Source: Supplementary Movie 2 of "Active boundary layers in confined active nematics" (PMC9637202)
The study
The authors make a cell-free active fluid from bovine brain microtubules, clusters of Drosophila kinesin-1 motors (expressed in E. coli), ATP and PEG, which bundles the filaments. At a water/oil interface it forms a thin layer of aligned, self-driven filaments, an active nematic. Such layers generally contain defects, points where alignment is lost: comet-like (+1/2) and trefoil-like (-1/2). The authors confine the layer with 3D-printed polymer walls, along which filaments tend to lie parallel, and study what happens near walls.

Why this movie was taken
It shows the layer inside one disk-shaped pool. Single panel, grayscale fluorescence by laser scanning confocal microscopy; 3% of the tubulin carries Alexa 647, so bright means more filaments and dark means few or none. Black outside the circle is outside the pool. The printed clock runs from 0.0 to 663.0, with no unit shown (taken as seconds), about 1.5 per distinct image. There is no scale bar in the frames, and the pool diameter is not stated.

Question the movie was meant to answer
How do the filament texture, any defects and the flow behave over time at the circular wall and in the interior?

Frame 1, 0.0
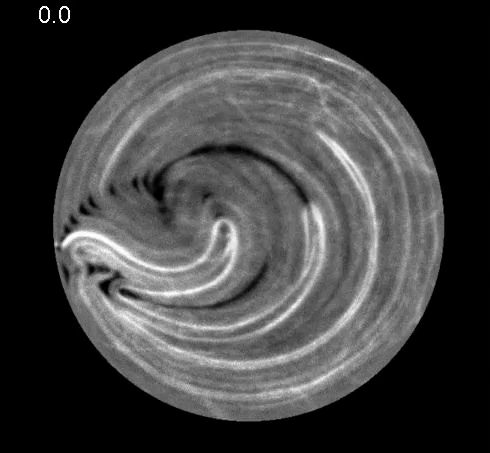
Kinesin-1 clusters bridge neighbouring microtubules in this layer and walk along them on ATP. Where the bridged filaments have opposite polarity they slide apart, so the PEG-bundled material keeps extending. In active nematics generally, extending bundles buckle, and sharp bends grow into pairs of comet-like and trefoil-like defects; the comets propel themselves, usually head first. Filaments lying parallel to a circular wall must carry a net defect charge of +1, typically as two comets. The movie can therefore test whether the wall merely guides the flow or also acts as a place where alignment fails and defects form.

At this moment the layer is wound into a spiral and its order is broken on one side. Filaments follow the wall around most of the rim, but at the left wall a dense bundle leaves it and runs inward, folding into a hairpin near the centre, probably the head of a comet-like defect. A second fold caps the bundles farther right, at the end of a long filament-poor arc, and may be another. Rows of small voids flank the bundle's root, suggesting that filaments there have been sharply bent or pulled apart. The curved shapes suggest circulation, but a single frame cannot give its direction or show that the wall produced these defects.

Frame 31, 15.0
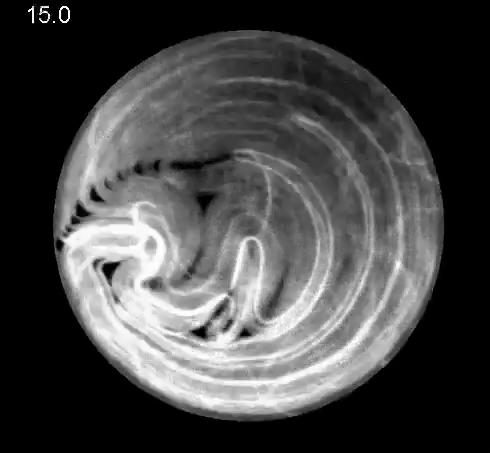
The layer's interior is circulating anticlockwise, driven by comets, while the bundle feeding it from the left wall buckles again and again. The inner hairpin swung head-first around the centre and the outer fold advanced the same way, supporting the earlier reading of both as comet-like defects. Next to the wall, however, the flow is split: filaments slide anticlockwise above the root but clockwise below it, at about a hundredth of the pool diameter per clock unit, so both sides feed the root.

The bundle's root stayed near its place at the left wall. Motor sliding probably kept lengthening this bundle faster than it could move away, so its S-bend sharpened and, between 4.5 and 7.5, kinked into a new inward hairpin with voids tearing open at its base. A second fold then rose close to the wall by 15.0. A three-armed void in the interior is probably a trefoil-like partner. Bend-driven defect formation is thus visible near the wall, though whether the wall causes it remains open. The sudden brightening at 15.0 looks like a display change, so it cannot be read as filament accumulation.

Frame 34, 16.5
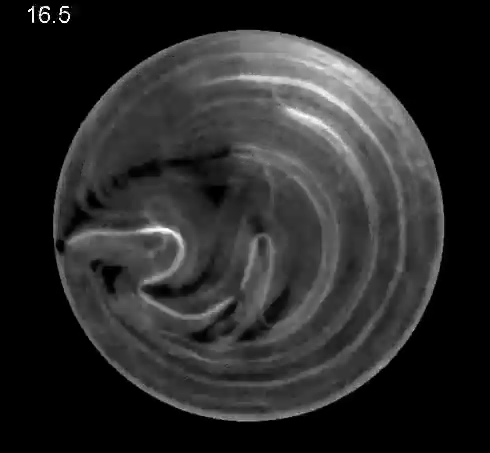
The wall-anchored bundle keeps lengthening and pushing its newer fold into the interior. Its root stays at the left wall while the rounded head moves inward by roughly a twentieth of the pool diameter in 1.5, as expected if kinesin sliding drives a comet-like defect from behind. Below the head, the bundle still turns through a sharp cusp, and the void on the cusp's inner side now reaches farther along the bend. Filaments there probably cannot bend tightly enough to stay aligned, so they separate.

The older hairpin leans and shifts anticlockwise with the circulation. The break between its near limb and the bundle curving up from the cusp has widened, suggesting that the once-continuous strand is being pulled apart as the two folds are carried differently. The three-armed void drifts slightly the same way, still consistent with a trefoil-like defect. Overall brightness fell back immediately, supporting an imaging change at 15.0, so void size alone is uncertain evidence.

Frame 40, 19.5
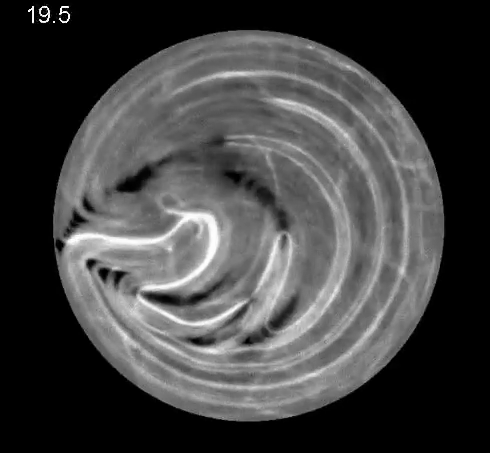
The wall-anchored bundle keeps extending, driving its newer fold head-first nearly a tenth of the pool diameter inward at a fairly steady speed. Root and cusp barely move, so the strand between cusp and head has lengthened, supporting motor-driven sliding as the push. The limb from the root now sags and rises before the head, where a strand splays off the outside of the bend: probably further buckling and fraying.

Ahead of the older hairpin, the three-armed void has become a chain of voids reaching the hairpin's head. Filaments there are probably bending too sharply to stay aligned, opening a track between comet and presumed trefoil; the two may later meet, but have not yet. The void below the root has likewise become a bridged row, leading to the cusp.

Outside these folds, bundle ends slide anticlockwise in smooth arcs. The strand break noted earlier now narrows, weakening the pulling-apart reading; the returned brightening is probably an imaging change.

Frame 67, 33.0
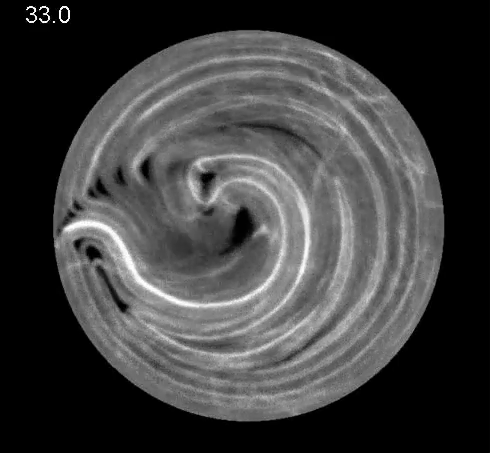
The motor-driven bundle has wound into a spiral: its newer fold moves head-first up past the centre, then curls left, anticlockwise, while its root stays near the left wall. The limb behind it lengthens from a nearly straight strand to a long S, as continued kinesin sliding would require. Its lower cusp smooths out and the gap outside it closes, so that part of the texture realigns. By 33.0 a void has opened inside the fold's head and its inner side is pinched to a cusp, probably over-bending.

Where arriving wall filaments turn into the bundle, the void above the root splits. One part is drawn to the spiral's core; the rest becomes a comb of bridged gaps reaching the wall. The bundle now arches sharply at its root, perhaps the next buckle.

The older hairpin fades into the circling filaments as its void track thins to an arc. That suggests healing, but I cannot identify a comet–trefoil annihilation.

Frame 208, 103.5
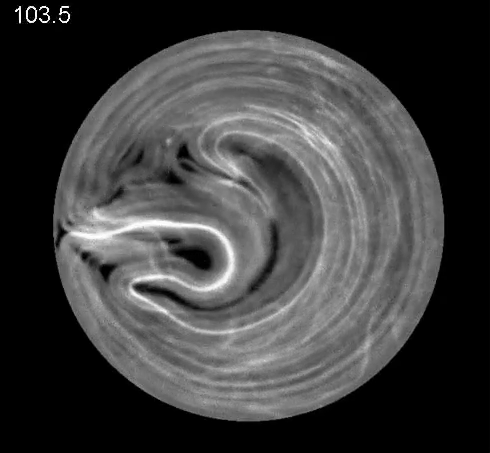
The pool has settled into a repeating but uneven pattern: filaments gather at one spot on the left wall, leave it as a dense bundle, and buckle into comet-like hairpins. The arch at the root did herald a new fold: a fresh hairpin lay near the centre by 45.0, with similar ones at 67.5 and 103.5 and unwound, spiral-like stages at 57.0 and 91.5. Around 79.5 the bundle kinked so tightly that it frayed into disconnected folds, yet a continuous bundle had re-formed by 91.5. Continued kinesin sliding probably lengthens the bundle beyond what it can hold straight.

The wall itself now fails beside the root. Gaps open 15–20° anticlockwise of it at about 66.0 and 96.0, slide clockwise along the wall and merge into it within about 5, each time pulling the root a few degrees back toward them. Wall filaments stream in from both sides, although the interior folds mostly turned anticlockwise early on. The gaps are probably new negative wall defects, and the rest of the rim stays aligned. This favours the wall as a recurrent defect source, with inflow gathering new defects into one root.

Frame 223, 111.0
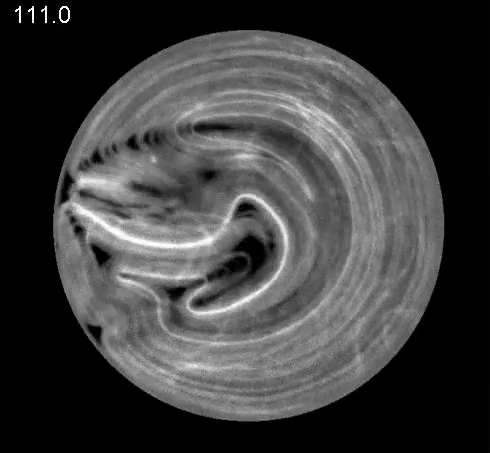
The wall now produces new alignment failures well away from the root, on both sides of it. By 106.5 a void opens at the wall about 25° clockwise of the root, and from 108.0 another lies about 45° anticlockwise of it. Both move along the wall toward the root, as the wall filaments do. Filaments beside the upper void turn inward as a second, splayed bundle, while the main root itself slides clockwise to meet it. By 111.0 the upper void and the root share one dark notch at the wall, with two stems still leaving it; the lower void is still on its way. Such convergence favours self-reinforcing inflow over a fixed wall flaw: new wall defects, probably negative, are swept into one site.

Meanwhile the main bundle buckles under continued kinesin-driven extension. Its hairpin advances inward, then a sharper fold rises on its upper limb, while the lower limb kinks into a second hairpin. The strand at that kink thins and frays into the enlarging central void, where slender looped filaments remain, suggesting over-bending.

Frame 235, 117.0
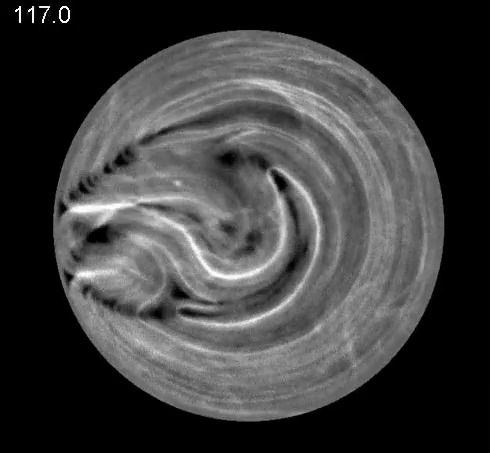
The wall-born defects are now feeding the inward bundles. With the upper void already fused into the root, the two stems that leave the shared notch draw together between 112.5 and 115.5, the splayed bundle zipping onto the old one to leave a common stem that forks a short way inside. The joined root then slides back anticlockwise along the wall. Inflow from both sides, with PEG bundling, probably holds the stems together.

The lower void runs clockwise about a sixth of the pool diameter without merging. Filaments behind it turn inward as a second short bundle capped by a rounded front, flanked by a row of voids. This looks like a new comet-like defect launched from the wall, leaving a negative partner there.

Farther in, the main hairpin's upper fold advances and its limbs close on the central void, squeezing it to a slit. The outer hairpin, facing the inner end of the upper void row, vanishes by about 114.0 as that row shortens and filaments there realign, the best candidate so far for comet–trefoil annihilation.

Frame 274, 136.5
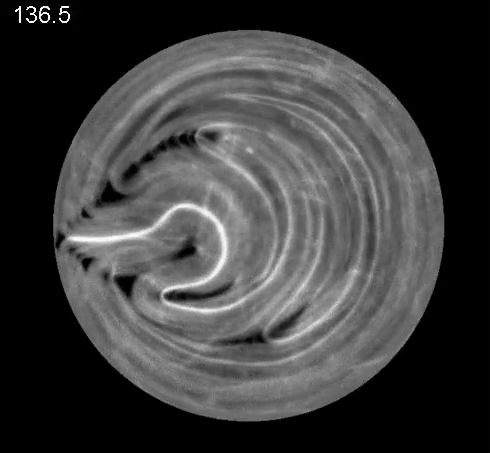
The wall's two inward bundles fuse into one, which then buckles again. From 117.0 to 120.0 the upper root slides anticlockwise and the lower one clockwise, and by 121.5 they meet at a point between their former positions. The wedge between their limbs closes by 127.5, probably as PEG and motor crosslinks zip them together. The meeting point lies where wall filaments arrive from both sides, which fits inflow as the gatherer; the root's near standstill afterwards does not by itself exclude a wall flaw.

Around this fusion, the arched upper limb appears to separate from the stem, leaving a fold in the upper interior. That fold barely advances, while voids between it and the trefoil-like void near the wall grow into a nearly continuous track.

The fused bundle, probably still lengthening by kinesin sliding, goes from a shallow S at 127.5 to a hook by 136.5. Its lower bend sharpens into a hairpin pointing back toward the wall, facing a three-armed void: a likely new comet–trefoil pair, still separate.

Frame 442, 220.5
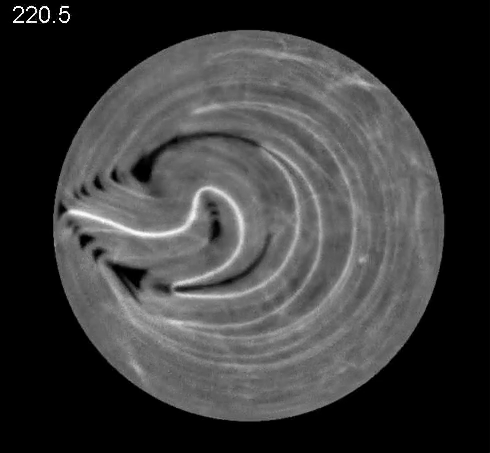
The layer settles into a regular beat. The fused bundle buckles to one side and then the other, swinging back and forth about every 13.5 clock units and leaving a comet-like hairpin on each flank in turn: upper at 211.5, lower by 216.0, upper again by 225.0 at the latest swing now under way. Each head points at the void track on its own flank, then opens into the nested arcs beyond the bundle as the next fold grows. Probably kinesin lengthens the bundle steadily, and each buckle biases the next to the opposite side. I cannot tell whether a hairpin annihilates with a negative defect or simply realigns.

Near the wall, filaments slide toward the root from both sides and part opposite it, so outflow returns as two counter-rotating streams. No new wall gap opens; the single root creeps clockwise by about 9°. The separate fold near the lower rim vanished by about 148.5 as filaments realigned. Thin strands that briefly crossed the bundle probably lay outside the layer.

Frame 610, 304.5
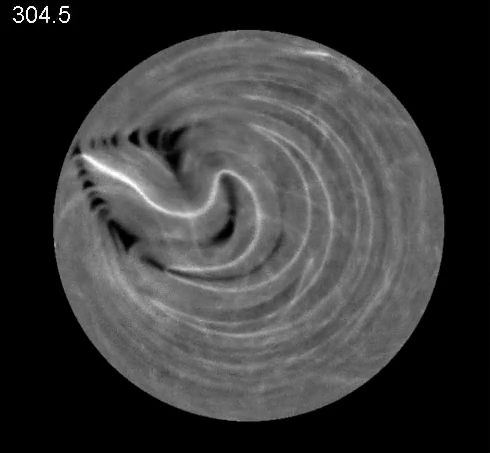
The regular beat continues while the whole pattern is carried slowly around the pool. The bundle still buckles to either side in turn about every 13.5, through some six cycles, so the void rows on its flanks lengthen into arcs and shorten to compact combs by turns as filaments realign. Each swing leaves another comet-like hairpin that opens into the stacked arcs. This steady rhythm shows that the motors keep working and that the layer is not jammed; the spacing of the swings probably reflects how fast kinesin adds bundle length against how much can be held before buckling.

The root slides clockwise along the wall by about 18°, a sixth of the pool diameter, somewhat faster after 262.5, and the axis of the beat turns with it. No new gap opens at the wall, so this drift needs no new defect. Wall filaments moving clockwise toward the root travel faster than those coming anticlockwise from the other side, roughly 1.8° against 1.3° per 1.5 clock units, so unequal inflow probably pushes it. Such persistent sliding makes a fixed wall flaw very unlikely as the anchor.

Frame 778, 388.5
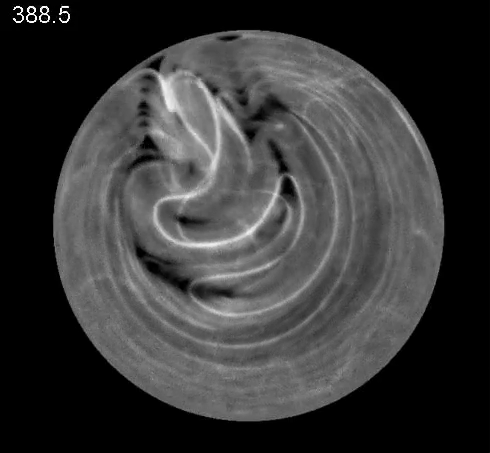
The regular beat breaks down as new defects open at the wall. The bundle still swings from side to side until about 324.0, then packs into tight folds by 333.0. At 336.0 a gap opens at the wall about 15° anticlockwise of the root, slides clockwise and merges within about 4. By 346.5 the bundle has frayed apart near the centre, its straight inner end separated from the spiral arc; a continuous hook lies there by 360.0.

At 366.0 a second gap opens nearly 20° clockwise of the root, slides anticlockwise and fuses with it by about 369.0, and the root steps several degrees clockwise to meet it. Part of the root's total advance, a tenth of the circumference, is therefore a jump toward a new wall defect and the rest slow creep; both argue against a fixed flaw.

From about 381.0 a second arched strand leaves beside the root and joins the bundle farther in. By 388.5 the bundle holds several stacked hairpins, probably comet-like defects, and a third wall gap has opened about 25° clockwise of the root. Wall defects probably disturb the rhythm by adding bundles.

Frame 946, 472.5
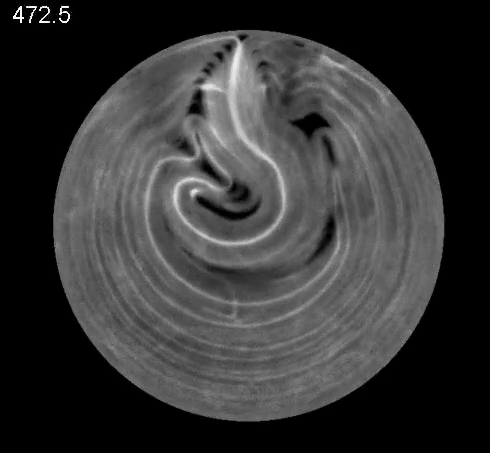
The wall returns to a single root, and the regular beat returns with it before the bundle coils the other way. The wall gap slides anticlockwise and merges with the root by about 393.0; by 402.0 the arched side bundle has gone. From about 402.0 to 444.0 the bundle again buckles to either side in turn every 12–13.5, leaving comet-like hairpins on the two flanks alternately, with no new gap at the wall. Steady kinesin-driven lengthening of one undisturbed bundle probably sets this rhythm.

By 459.0 the latest fold loosens and the left void row narrows to a slit beside a side strand. By 472.5 the bundle passes on the other side of the centre and its inner end coils inward clockwise, so the spiral's handedness is not fixed. Near the wall, filaments still converge on the root from both sides, so the wall flow did not reverse. A three-armed void opens on the right, probably trefoil-like.

The root drifts about 27° clockwise, mostly early. A small new wall void about 20° clockwise of it suggests renewed defect seeding.

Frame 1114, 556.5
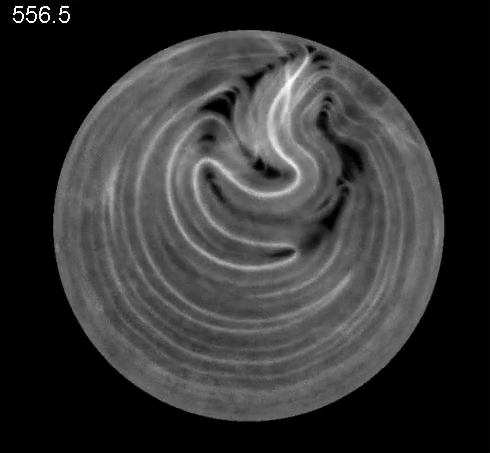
The wall seeds defects in quick succession, and their fusion drives the root back and forth. Gaps on both sides of the root close on it between 472.5 and 480.0. Others open clockwise of it at 489.0, anticlockwise at 502.5 and clockwise again at 513.0; each slides along the wall and merges within about 6, pulling the root toward it. The root therefore zigzags: about 8° anticlockwise by 486.0, clockwise by 501.0, back by 514.5 and clockwise by 528.0. The wall is thus a repeated source of defects, and inflow gathers them into one site.

The bundle buckles irregularly meanwhile. By 486.0 it had crumpled and split around voids; by 501.0 it swept past the centre anticlockwise, then by 514.5 turned the other way through a sharp cusp. The later gaps open on the side toward which it had just swept, perhaps because filaments there are over-bent.

From 528.0 no new gap opens, the root creeps clockwise to about 25° beyond its start, and the bends deepen into stacked hairpins. The lowest, comet-like, faces a void track without annihilating.

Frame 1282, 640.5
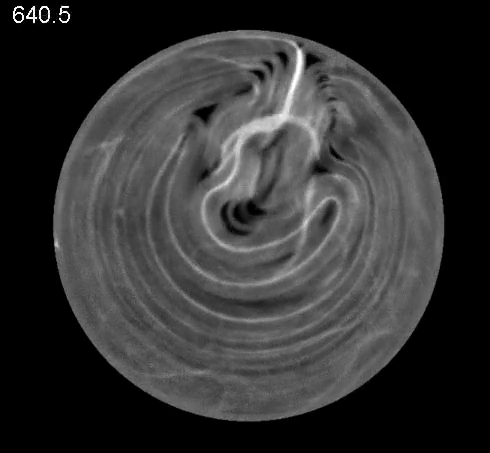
The root takes in more wall defects, and the beat then resumes until a thick strand disturbs it. Gaps open anticlockwise of the root at 559.5 and 567.0, slide clockwise and merge within about 4; the second stem beside the root at 570.0 belongs to one of these. Their fusion draws the root nearly 20° anticlockwise by 585.0. The bundle, frayed across the fold below at 570.0, then realigns into one smooth S-bend.

From about 580.0 to 612.0 the bundle buckles to either side in turn roughly every 13.5, leaving comet-like hairpins on both flanks between void rows, again while the wall has one main root. Kinesin sliding probably lengthens it steadily.

By 627.0 a thick, abruptly ended segment overlaps the bundle, probably filament mass joining from outside the layer, and the strands part into a loop. By 640.5 the straight stem meets an arch whose two limbs enclose a looser interior, with a cluster of voids at the hook's base. This looks like a fork, but the arch may only cross over the stem. Meanwhile the root creeps back clockwise by about 17°.

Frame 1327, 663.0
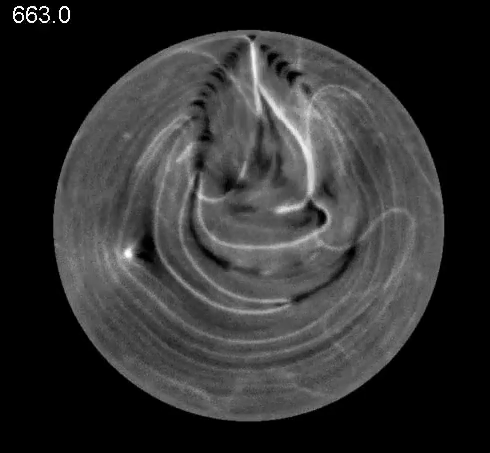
The wall-fed bundle goes on launching nested comet-like hairpins, at about its earlier pace. By 643.5 the stem has pushed a V-shaped fold past the fading arch, which supports the arch having merely overlapped it. That fold reaches the centre by 648.0, then elongates and curls anticlockwise, as kinesin-driven lengthening would predict. A second fold hangs from the bundle by 655.5 and widens behind it, while the first narrows and is displaced outward with a void track ahead. By 663.0 the second is a hairpin too, frayed around an abrupt bundle end.

The older right-hand hairpin meets the void row by 648.0 and has opened into aligned strands by 652.5, a good candidate for comet–trefoil annihilation. The old left fold is carried toward the wall, pinched around a void, probably over-bent.

Two wall gaps open anticlockwise of the root, at 649.5 and 657.0. Each slides clockwise while the root moves to meet it, and both have merged by 663.0, shifting the root nearly 20° anticlockwise. New wall defects thus fuse into the root and relocate it.

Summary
Kinesin-1 clusters probably slide PEG-bundled microtubules past one another, so bundles lengthen, buckle and fold into comet-like defects. Throughout the movie, filaments lie along most of the circular wall and stream along it from both sides into one main root, where they turn inward as a dense bundle flanked by voids. From 0.0 to 103.5 the bundle buckled unevenly, and its interior folds mostly turned anticlockwise early on. Gaps opened at the wall near 66.0, 96.0 and 106.5–108.0, and all merged into the root, the last by about 121.5. From about 140.0 to 324.0 the bundle beat regularly, buckling to either side in turn about every 13.5, with no new wall gap before 336.0, while the root crept clockwise. New gaps at 336.0, 366.0 and 388.5 came with irregular folding. The beat returned at about 402.0–444.0 and 580.0–612.0, with bursts of wall gaps between (472.5–513.0, 559.5–567.0) and after (649.5–657.0). By 663.0 the root lay about a quarter turn clockwise of its start.

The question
The wall aligns filaments around most of the rim, yet it is also a recurrent defect source: about fifteen gaps opened there, slid along the wall and fused with the main root, usually within 3–12. Near the wall, flow converges on the root from both sides and parts opposite it, forming two counter-rotating streams at about a hundredth of the pool diameter per clock unit. In the interior, the bundle stretches, buckles alternately and sometimes frays (79.5, 346.5, 663.0); a few comet–trefoil pairs may annihilate (114.0, 652.5). Defect charges here are inferred from shape, but the authors' charge map of about 104–130 of this recording marks hairpin heads positive and the fused root negative. In simulated channels, elastic interactions likewise attract negative defects to walls (PMC6104062).

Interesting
First, the root wanders yet stays single for most of the movie. It creeps clockwise without new gaps, probably because inflow from one side is faster, and steps toward each new gap that fuses with it. I am confident that it is not pinned by a wall flaw: in the authors' smallest notched pool, by contrast, the root mostly stayed at the notch for 300. Less certain is what opens the gaps. Velocimetry at the wall before each gap, in repeat runs, would test this.

Second, the bundle beats like a flapping jet. The rhythm is regular while the wall holds one root and irregular when new wall defects arrive. I am confident of the association, not of which causes which. A steady supply of length with a buckling threshold would explain the period; measuring it at several ATP concentrations and pool sizes would test that.

Third, the voids flanking the root often form regularly spaced rows separated by filament bridges (0.0, 136.5, 663.0). Splayed filaments may tear apart at a spacing set by bundle cohesion. The pattern is clear, its cause speculative. Measuring spacing while varying PEG and motor concentration, with sparse labelling to show filament orientation in the bridges, would test it.

